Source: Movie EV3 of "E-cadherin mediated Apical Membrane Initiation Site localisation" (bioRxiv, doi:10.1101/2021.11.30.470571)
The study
The authors grow mouse embryonic stem cells in 3D in Matrigel, where single cells become multicellular clusters that can polarise and form a lumen (a central fluid space). They test what cell division and the adhesion protein E-cadherin (gene Cdh1) do in this process.

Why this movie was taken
To follow living clusters, with and without E-cadherin, over the period when lumens are expected. All cells express LifeAct-mRuby, which labels F-actin (shown in grey). Each image covers the central 5 µm of a cluster, by spinning disk confocal. Four panels, left to right: A, wild-type (ES-E14), from 48 h in culture; B, Cdh1 knock-out, from 48 h; C, wild-type, from 74 h; D, Cdh1 knock-out, from 78 h. Each panel has its own clock (hours:minutes in Matrigel), ending at 68:00, 68:00, 83:30 and 88:30. Frames are 1 h apart in A and B and 30 min in D; for C the caption says 1 h, but the printed times suggest about 30 min. Scale bars 25 µm.

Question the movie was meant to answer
How do the shape and inner organisation of the clusters change over time, and does this differ between wild-type and Cdh1 knock-out?

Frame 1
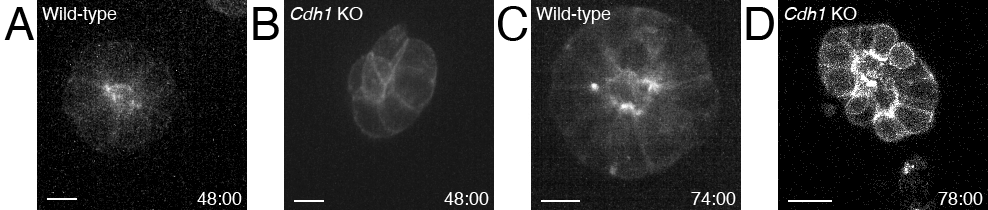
Mouse embryonic stem cells in Matrigel are building small epithelia. Each cell must orient, with its basal side against the matrix and its apical side inward, where a lumen can open. In other work, this axis needs β1-integrin sensing the matrix, and the lumen then opens by hollowing between apical membranes (PMC3991392), while E-cadherin couples neighbours through catenins to cortical actin. LifeAct shows where F-actin gathers, so a focus at the centre suggests an apical domain without proving it. Removing E-cadherin tests whether that adhesion is needed for the axis, for the lumen, or for holding the cells in a smooth, closed shell.

At 48 h the wild-type cells already share a radial organisation: F-actin is concentrated centrally inside a nearly round cluster, with no clear cavity. In the knock-out, cells still touch, and actin is enriched where several meet inside, but the cluster is uneven and no open lumen is evident.

In the older wild-type cluster, wedge-like cells surround patchy actin bordering a small centre, probably an early lumen. The older knock-out cells also put their strongest actin inward, so inward polarity seems to survive, but their wall looks folded: the actin belt curves through two pockets, and a notch holding a round cell indents one flank. The authors' surface rendering of this time (Movie EV4) also shows a deeply folded cluster. Panel brightness cannot be compared as actin amount.

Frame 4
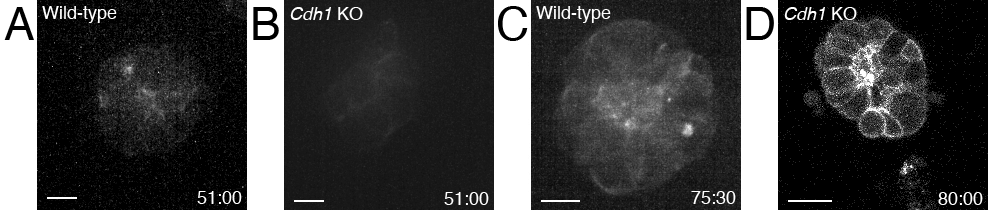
The knock-out cells keep their inward actin axis while failing to hold fixed positions, which suggests that E-cadherin loss mainly affects cohesion. In the older knock-out, actin that bordered two inner pockets is by 80:00 mostly gathered at one centre with cells fanned around it, and a strand runs toward the rounded cells at one end. The notch in its flank persists and reaches inward at 79:00, so the wall is still folded. Outer cells change shape and neighbours between frames (the clock skips 79:30). Cortical tension probably rounds them where weak contacts cannot flatten them; mitotic rounding could contribute, but no division can be followed. The younger knock-out cells likewise bulge into separate lobes by 50:00; the fading at 51:00 is probably lost focus.

Both wild-type clusters keep a nearly round, shared outline, as expected if junctions transmit tension between neighbours. In the younger one, the central actin patch thins, and by 50:00 to 51:00 its brightest spot lies off centre, so the presumed apical site is not yet fixed. In the older one, actin outlines a small cavity about 20 µm across at 74:30, supporting an early lumen, then looks diffuse by 75:30. A shifted imaging plane could explain this, so lumen collapse cannot be claimed.

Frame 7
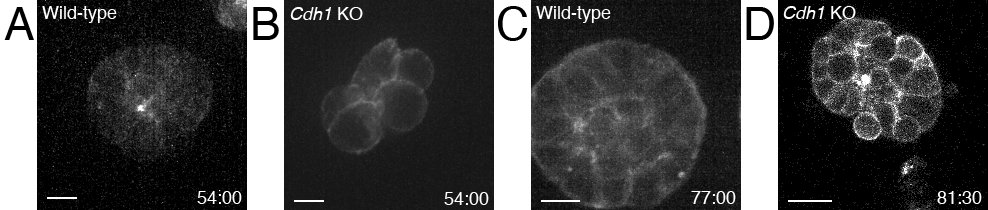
The knock-out cells keep gathering actin inward, but their wall is not yet closed around it. In the older cluster, actin lines a small inner space at 80:30 to 81:00; by 81:30 cell bodies occupy that region and the actin is a compact focus plus a branching seam between cells. A sharp notch still separates two lobes on one flank, and the authors' surface rendering of 81:30 (Movie EV4) shows a cup-like wall whose inner space opens to the outside. The inner space is therefore probably a cleft between folds, filled or revealed as cells and plane shift, not a sealed lumen that collapsed. At the other end, one edge cell pulls free of most contacts and becomes nearly spherical, as expected when cortical tension outweighs adhesion; pre-mitotic rounding is also possible.

The younger knock-out cells are sharp again by 52:00, confirming that the fading was optical. They meet at shared contacts but bulge separately, and the outward-pointing tip of one, present from the start, becomes ruffled and actin-rich at 53:00.

The younger wild-type cells show a single central actin focus by 53:00 to 54:00, probably a shared apical site, inside a smooth outline. In the older wild-type, an inner actin arc at 76:30 encloses a space about 33 µm across, wider than the 20 µm at 74:30, while the outer diameter stays near 110 µm. This fits a growing lumen; the arc gives way to scattered segments at 77:00.

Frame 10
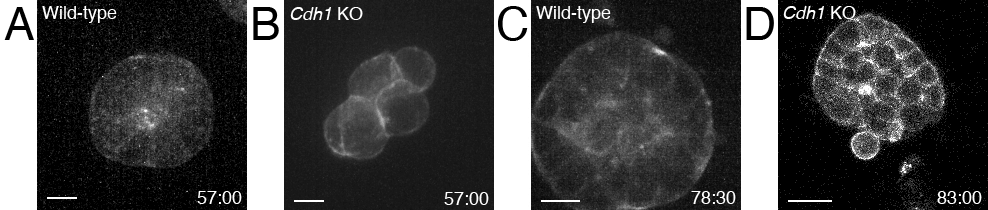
The knock-out cells begin to smooth over their folded flank while losing hold of a cell elsewhere at the edge. In the older cluster, the notch between two lobes, still visible at 82:00, is gone by 82:30: a continuous row of cells covers it, above a straight actin line that may mark where the lobes met. Residual adhesion may be sealing the fold, although one plane cannot show whether the whole cleft closes. The inner focus weakens at 82:00 but is back in nearly the same place by 82:30, so that dip was probably a plane shift. The spherical edge cell moves outward by 82:00 and then stays round, touching its neighbours over only a small area. Rounding for at least 90 minutes without visible division makes mitosis less likely than weak adhesion. A nearby edge cell, round at 81:30, is no longer a separate bulge at 82:00, so cohesion varies locally.

The younger knock-out's outward tip leaves the plane or retracts, and the cells stay lobed, with actin along shared contacts and no clear lumen.

In the younger wild-type, the central focus becomes a cluster of puncta where cell contacts converge at 56:00, perhaps an apical site being remodelled. The older wild-type cells show a long inner actin arc at 77:30, the clearest apical-like boundary yet, but it encloses textured signal and blurs afterwards.

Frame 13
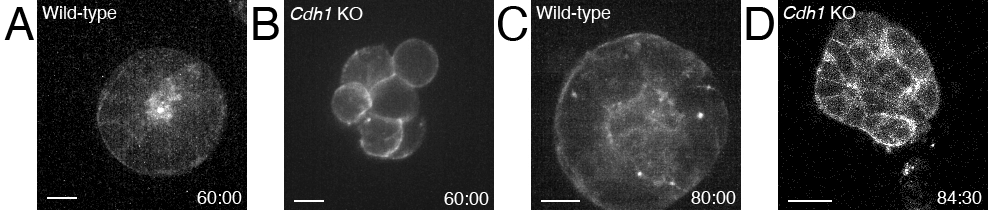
The wild-type cells are consolidating a shared apical region. In the younger cluster, the central puncta become a broader actin patch around one bright focus by 60:00, probably an enlarging apical site, while the outline becomes rounder. No cavity opens. In the older cluster, bright segments at 79:30 are followed at 80:00 by a nearly continuous, scalloped inner boundary, stronger evidence for a lumen lined by many apical surfaces, although its interior is still textured and not dark.

The older knock-out cells show that separation is reversible: the spherical edge cell builds actin-rich caps by 84:00, then flattens along its neighbours by 84:30. Residual adhesion or matrix confinement could draw it back, so weak cohesion need not mean shedding. The cluster's outline is now nearly smooth, consistent with a wall that is closing up. Its compact inner focus becomes a streak and then fades as actin gathers along other contacts.

The younger knock-out cells rearrange hourly and one probably divides. At 58:00 a large, round cell has a strong, even actin cortex, as in mitotic rounding; at 59:00 two cells divided by a straight actin-rich contact occupy its place. Nuclei are not labelled, so cells entering the plane remain possible.

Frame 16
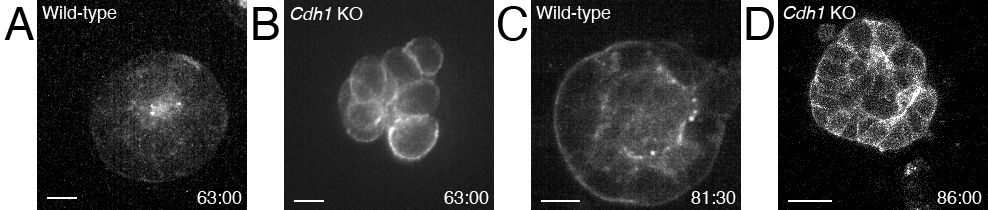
The older knock-out cells now appear to surround one central space. At 85:00 a region darker than most cell bodies opens at the cluster centre, and it stays in the same place through 86:00 inside a closed, nearly smooth wall. The authors' surface rendering of 85:00 (Movie EV4) likewise shows a closed shell around a single inner space. Because the wall was folded and notched earlier, these cells probably sealed a cleft, rather than only hollowing between apical membranes; this is an inference, as one plane does not show the last opening close. Closing still works without E-cadherin, perhaps through N-cadherin, which rises in other E-cadherin-null embryonic stem cells (PMC3925315). The flattened edge cell lies within the wall by 85:00, while another bulges out at 85:30. By 86:00 a thick actin arc, probably apical, lines a hazy strip beside the dark space.

The older wild-type cells line one shared lumen. Their scalloped inner boundary persists, and by 81:00 to 81:30 it spans about 40 µm, twice its 74:30 width, while the outer diameter has hardly changed, so the cavity is probably widening. The younger wild-type cells keep a central actin patch, without a cavity.

The younger knock-out cells keep changing partners. At 61:00 several form a file with flat, actin-rich contacts, so they can still adhere. By 63:00 they bulge as spheres, one with a strong outer cortex, suggesting high tension or mitotic rounding.

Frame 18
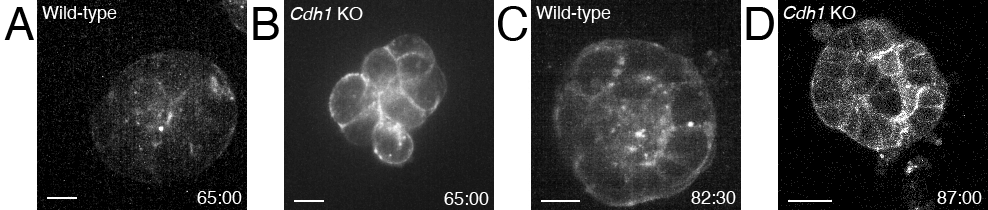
The older knock-out cells keep and clarify their central space, so a lumen-like cavity can form without E-cadherin. The dark region holds its place through 86:30 and by 87:00 is a clear oval, as expected of a fluid-filled space. The actin arc seen at 86:00 persists on the same side; it meets the oval at one end, but elsewhere a hazy strip lies between them, perhaps lumen containing apical membrane or cytoplasm seen obliquely. Actin along this side branches between neighbouring cells, and the shell stays closed although edge cells keep bulging and flattening.

In the older wild-type, the inner boundary resolves into a ring of puncta at 82:00, about 43 µm across, so the wider cavity is kept. Puncta fill the interior at 82:30, while radial contacts between surrounding cells sharpen; the plane may now graze the apical surface. The younger wild-type actin patch stretches into a streak, then shrinks to a focus and short segments, still without a cavity.

The younger knock-out's strong-cortex sphere persists at 64:00; a smaller cell with internal puncta occupies its place at 65:00. Division is possible, but no daughter pair is resolved.

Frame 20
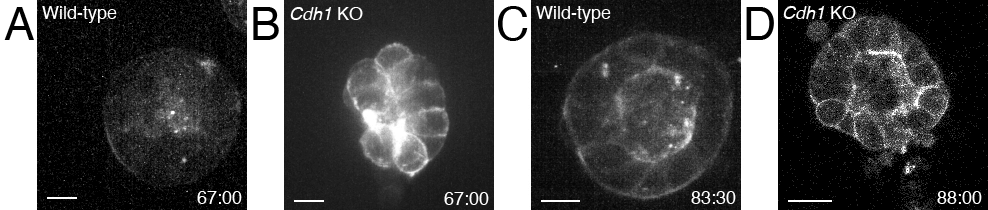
The older cultures of both genotypes now organise actin around a central space, so losing E-cadherin does not abolish inward polarity. In the wild-type, a smooth actin arc returns at 83:00 and becomes a nearly closed inner ring by 83:30, with puncta probably marking apical junctions. Its return within 30 minutes supports a grazing plane at 82:30 rather than lumen collapse. The ring is about 50 µm across, some 2.5 times its 74:30 width, while the outer diameter is still about 110 µm: the lumen has grown at the expense of wall thickness, as fluid pumping or wall thinning would produce. The interior remains textured, but the shell is round and cohesive.

In the older knock-out, the arc at 87:30 bends around the hazy region beside the dark space; by 88:00 a broader polygonal boundary surrounds both, and the dark area is more than twice that at 87:00. The lumen may be enlarging or merging with a neighbouring pocket, while several edge cells round up.

In the younger knock-out, two round cells share an actin-rich contact at 66:00, perhaps daughters of the earlier sphere, though a neighbour could have moved in. By 67:00 very intense actin fills their inner ends, perhaps from contraction, apical assembly or a dying cell. The younger wild-type cells keep central puncta without a cavity.

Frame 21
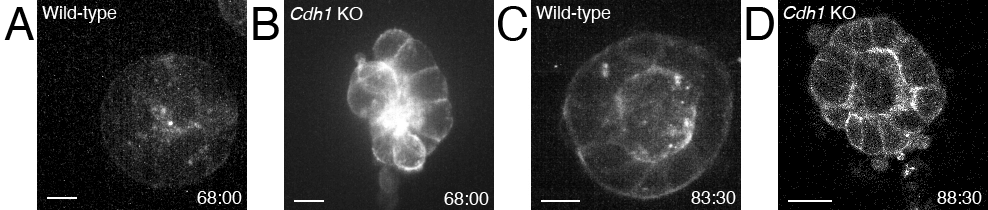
The older knock-out cells now form a nearly complete single-layered epithelium around one central space, so they can build a lumen-like cavity without E-cadherin. The actin boundary seen at 88:00 persists at 88:30 and encloses a more uniformly dim interior, supporting the idea that the dark space and its hazy neighbour belong to one lumen. Cells at one end change from rounded bulges to narrow wedges with radial contacts, so remaining adhesion can still pack them. The outer edge stays scalloped, with small bodies outside that may be shed fragments.

In the younger knock-out, the separate intense patches give way to one diffuse central mass, with wedge-shaped cells pointing toward it. This favours a shared contractile or apical site, but a dying cell remains possible, and no cavity is visible.

The younger wild-type cells keep a central focus with short actin branches inside a smooth outline, and end without a cavity. The older wild-type sequence has ended at 83:30. Across these clusters, E-cadherin loss disrupts cohesion and outline more than inward polarity.

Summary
Embryonic stem cells in Matrigel build epithelia by orienting an actin-rich apical side inward, while adhesion and cortical tension set how tightly neighbours pack. In other work, β1-integrin sensing of the matrix is needed for this axis and the lumen opens by hollowing between apical membranes (PMC3991392). The younger wild-type cells keep one smooth, round outline from 48:00 to 68:00 while the cluster widens by about a fifth; a central actin patch or focus is remodelled but opens no clear cavity. The younger knock-out cells stay lobed, change neighbours hourly, probably divide at 58:00 to 59:00, and end with intense actin at their inner ends (67:00 to 68:00).

The older wild-type cells enlarge one central lumen: its actin boundary widens from about 20 µm (74:30) to about 50 µm (83:30) while the outer diameter stays near 110 µm. The older knock-out cells begin as a folded, notched wall (78:00 to 82:00). The notch is covered by 82:30, a dark central space appears at 85:00, and it enlarges to 88:30 within an almost complete single-layered wall. Edge cells repeatedly round up and flatten.

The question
The movie answers largely in outline. Clusters of both genotypes concentrate actin inward and later surround a lumen-like space (C throughout, D from 85:00), so E-cadherin is not strictly required for that organisation. They differ in cohesion and probably in route. Wild-type outlines stay smooth and round while an internal lumen expands. Knock-out cells bulge and rearrange (B at 54:00 and 60:00, D at 81:30), and the older cluster apparently closes a fold to enclose its space; the authors' renderings (Movie EV4) show it open at 81:30 and closed at 85:00. No clear lumen opens by 68:00 in A or B. One cluster per condition, unmatched older windows, shifting planes and no apical or lumen marker prevent conclusions about frequency or timing. The printed bars would make cells in B over twice as wide as in D, so sizes should not be compared across panels. The role of division is not tested here.

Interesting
1. The older knock-out's folded wall (notch at 78:00 to 82:00) becomes a closed shell around one space (85:00 to 88:30). Without E-cadherin, cells may make a lumen by closing a cup, as folding kidney epithelial sheets do in other work (PMC4149355), rather than only by hollowing. The smoothing and the later space are fairly certain, the sealing is inferred. Image full volumes with podocalyxin and an external fluid tracer that can enter only an open cleft.

2. A knock-out edge cell becomes a sphere (81:30), flattens along its neighbours (84:30) and lies within the wall by 85:00. Residual adhesion, perhaps N-cadherin, which rises in E-cadherin-null embryonic stem cells (PMC3925315), or matrix confinement could recapture it. The behaviour is fairly certain, the cause is not. Track labelled nuclei and membranes in 3D, then block N-cadherin or soften the matrix.

3. Very intense actin gathers at the younger knock-out's centre (67:00), becoming a diffuse mass by 68:00. It could be contraction, apical assembly or a dying cell; the increase is clear within this panel, its meaning is not. Combine LifeAct with myosin, apical and caspase reporters, and test myosin inhibition.

